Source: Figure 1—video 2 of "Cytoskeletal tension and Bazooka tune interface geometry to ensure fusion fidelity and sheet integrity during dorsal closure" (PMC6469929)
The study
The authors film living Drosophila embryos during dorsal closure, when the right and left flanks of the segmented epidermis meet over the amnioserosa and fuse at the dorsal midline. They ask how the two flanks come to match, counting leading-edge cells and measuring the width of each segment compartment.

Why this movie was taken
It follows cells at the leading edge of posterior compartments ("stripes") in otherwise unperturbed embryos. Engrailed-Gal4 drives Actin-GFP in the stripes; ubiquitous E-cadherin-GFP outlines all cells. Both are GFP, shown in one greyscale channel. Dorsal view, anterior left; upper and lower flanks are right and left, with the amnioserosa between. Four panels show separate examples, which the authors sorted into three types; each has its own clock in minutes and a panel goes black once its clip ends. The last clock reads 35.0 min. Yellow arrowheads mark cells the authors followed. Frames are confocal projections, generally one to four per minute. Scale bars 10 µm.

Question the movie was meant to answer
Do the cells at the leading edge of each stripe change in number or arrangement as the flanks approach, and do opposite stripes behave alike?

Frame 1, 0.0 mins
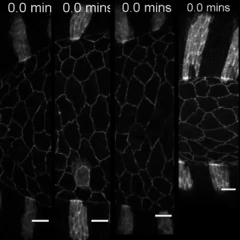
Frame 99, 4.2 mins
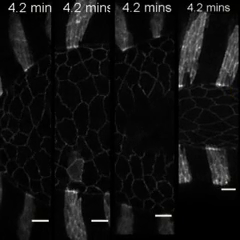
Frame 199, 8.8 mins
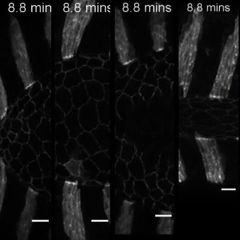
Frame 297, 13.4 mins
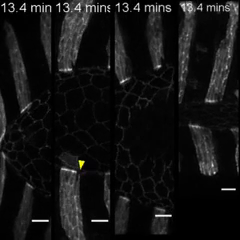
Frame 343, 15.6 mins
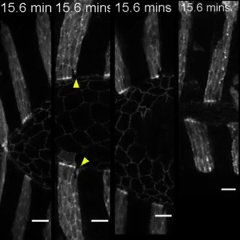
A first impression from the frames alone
One diffusely labelled amnioserosa cell sits in register with an Engrailed stripe, meets its front, then disappears. Seen: among amnioserosa cells showing only E-cadherin outlines, a single cell has label throughout its body. It starts about one cell row ahead of the lower stripe, nearly in line with it. The dark cells between are lost from view, so it lies against the actin-rich front by about frames 217-297. It then flattens to a thin band and is barely detectable or gone by frame 477. No equivalent is seen ahead of the upper stripe. Known: amnioserosa is not expected to be a major Engrailed-Gal4 domain. Inference: it may be an epidermal cell displaced into the amnioserosa, an amnioserosa cell that switched on the driver, or a cell at the tissue border with mixed identity. Its fate (ingression, incorporation or death) is not shown.

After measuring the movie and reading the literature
Stray stripe-labelled cells in the fly amnioserosa
In fly embryos closing their back, three cells in the tissue filling the gap glowed as if they belonged to the skin stripe they faced, and each flattened as that stripe advanced; what they are and what became of them was not tested.

The deciding tests, Engrailed and amnioserosa-marker staining, lineage tracing and z-sections, cannot be run on this one-channel projection. What follows is therefore a confirmed sighting with an unproven identity.

During dorsal closure the epidermis advances over the amnioserosa, and Engrailed-Gal4 is used to mark the posterior epidermal stripes. In the second example a single polygon of the E-cadherin network, one unlabelled cell ahead of the lower stripe, is filled with signal at about 40 grey levels, against about 5 in a sampled neighbouring region and about 70 in the stripe. The dark cell between is lost, the labelled cell meets the actin-rich front between about frames 217 and 297, its height falls from about 25 to about 10 pixels by frames 313-385, and it is essentially gone by 477. Its register is looser than reported: its centre starts at or just beyond the posterior edge of the stripe and moves in line later.

I found three such cells: this one, one in panel 3 after the view changes at frame 353, and one in Figure 1-video 1. That is one of five other movies opened; the other four cannot test it. Whether the three come from different embryos is unknown. All three overlap a stripe front and all three flatten, but most stripe fronts have no such cell. Because a cell is wider than a stripe front, overlap by chance is likely (roughly 0.4 for three of three), so I do not claim alignment.

The likeliest account is a peripheral amnioserosa cell expressing the reporter. In panel 2 its size and shape match its neighbours, and unlabelled edge cells appear to flatten similarly (by eye). A displaced or mixed-identity epidermal cell remains a serious rival, since every case lies close to a stripe. The streaky haze beyond the cell in frames 1-150 could be basal protrusions or out-of-focus material. "Disappears" means flattened or covered at the edge; neither death nor ingression is shown.

The authors display this same cell in Figure 1-figure supplement 3B without comment. Their text considers mixer cells and posterior intercalating cells; this cell stays on the amnioserosa side of the front while visible. The nearest result opened is the Engrailed reprogramming of epidermal mixer cells (PMC2882433). What is left as new is only the sighting of three reporter-filled cells across the tissue border. Sporadic Gal4 expression outside an expected domain is ordinary (established knowledge), so interest is low to modest. It would rise if Engrailed protein staining and a blind count showed such cells to favour stripes.

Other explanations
1. Displaced dorsal epidermal (engrailed) cell, or a cell of mixed identity at the border: about 30%. For: 3 of 3 lie within one or two cells of a stripe front. Against: in panel 2 an unlabelled cell separates it from the stripe at the start and it resembles its amnioserosa neighbours. 
2. Haemocyte, yolk or out-of-focus body in the projection: about 5%. For: medial and posterior haze; maximum projections. Against: label fills one E-cadherin polygon and deforms with it. 
3. Movie artefact or scaling: about 2%. Against: 6-8 fold interior contrast over some 200 kept frames, and the cell is in the published figure. 
4. Incorporation into the leading edge: about 3%. Against: it stays on the amnioserosa side of the actin front until it thins out, and the authors' arrowheads mark the stripe's posterior corner. The last step is unresolved. 
Fate: death, ingression and tucking under the epidermis cannot be separated without z.

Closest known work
Nearest: PMC2882433 (Gettings 2010; opened by keyword passages): anterior-compartment epidermal cells switch on engrailed de novo through JNK and enter the posterior compartment. Same: Engrailed outside its usual compartment during closure. Differs: those are epidermal mixer cells; here the cell is on the amnioserosa side and labelled from the first frame. Its Figure S6 (en-gal4 pattern in mixer cells) was not seen. Left as new: only that 3 reporter-filled cells lie on the amnioserosa side of stripe fronts. 
PMC9148979 (passages opened): engrailed-GAL4 used as epidermal strips; no labelled amnioserosa cells in those passages. 
PMC5851697 (passages opened): Megaselia has a distinct amnion next to the epidermis; no engrailed-labelled extraembryonic cells in those passages. 
Six searches gave no title or opening reporting engrailed-Gal4 in amnioserosa; titles, abstracts and open papers only, so weak evidence of absence.

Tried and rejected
Automatic segmentation over-split cells, so it only ranks interior brightness. Two threshold trackers failed: one merged cell and stripe, one found nothing. The third worked to about frame 385, with doubtful fronts at 313 and 337, then locked onto the stripe; late frames rest on eye. No neighbour area was measured, so "neighbours flatten too" is by eye. Diffuse glow in mid-amnioserosa of Fig 1-video 1 was rejected: it spans several cells and fits the hindgut marked in Figure 1A. The blank frames at 349-351 and change of view affect panels 1 and 3, not panel 2. The low chance estimate for stripe alignment was rejected on re-check, because it ignored cell width.

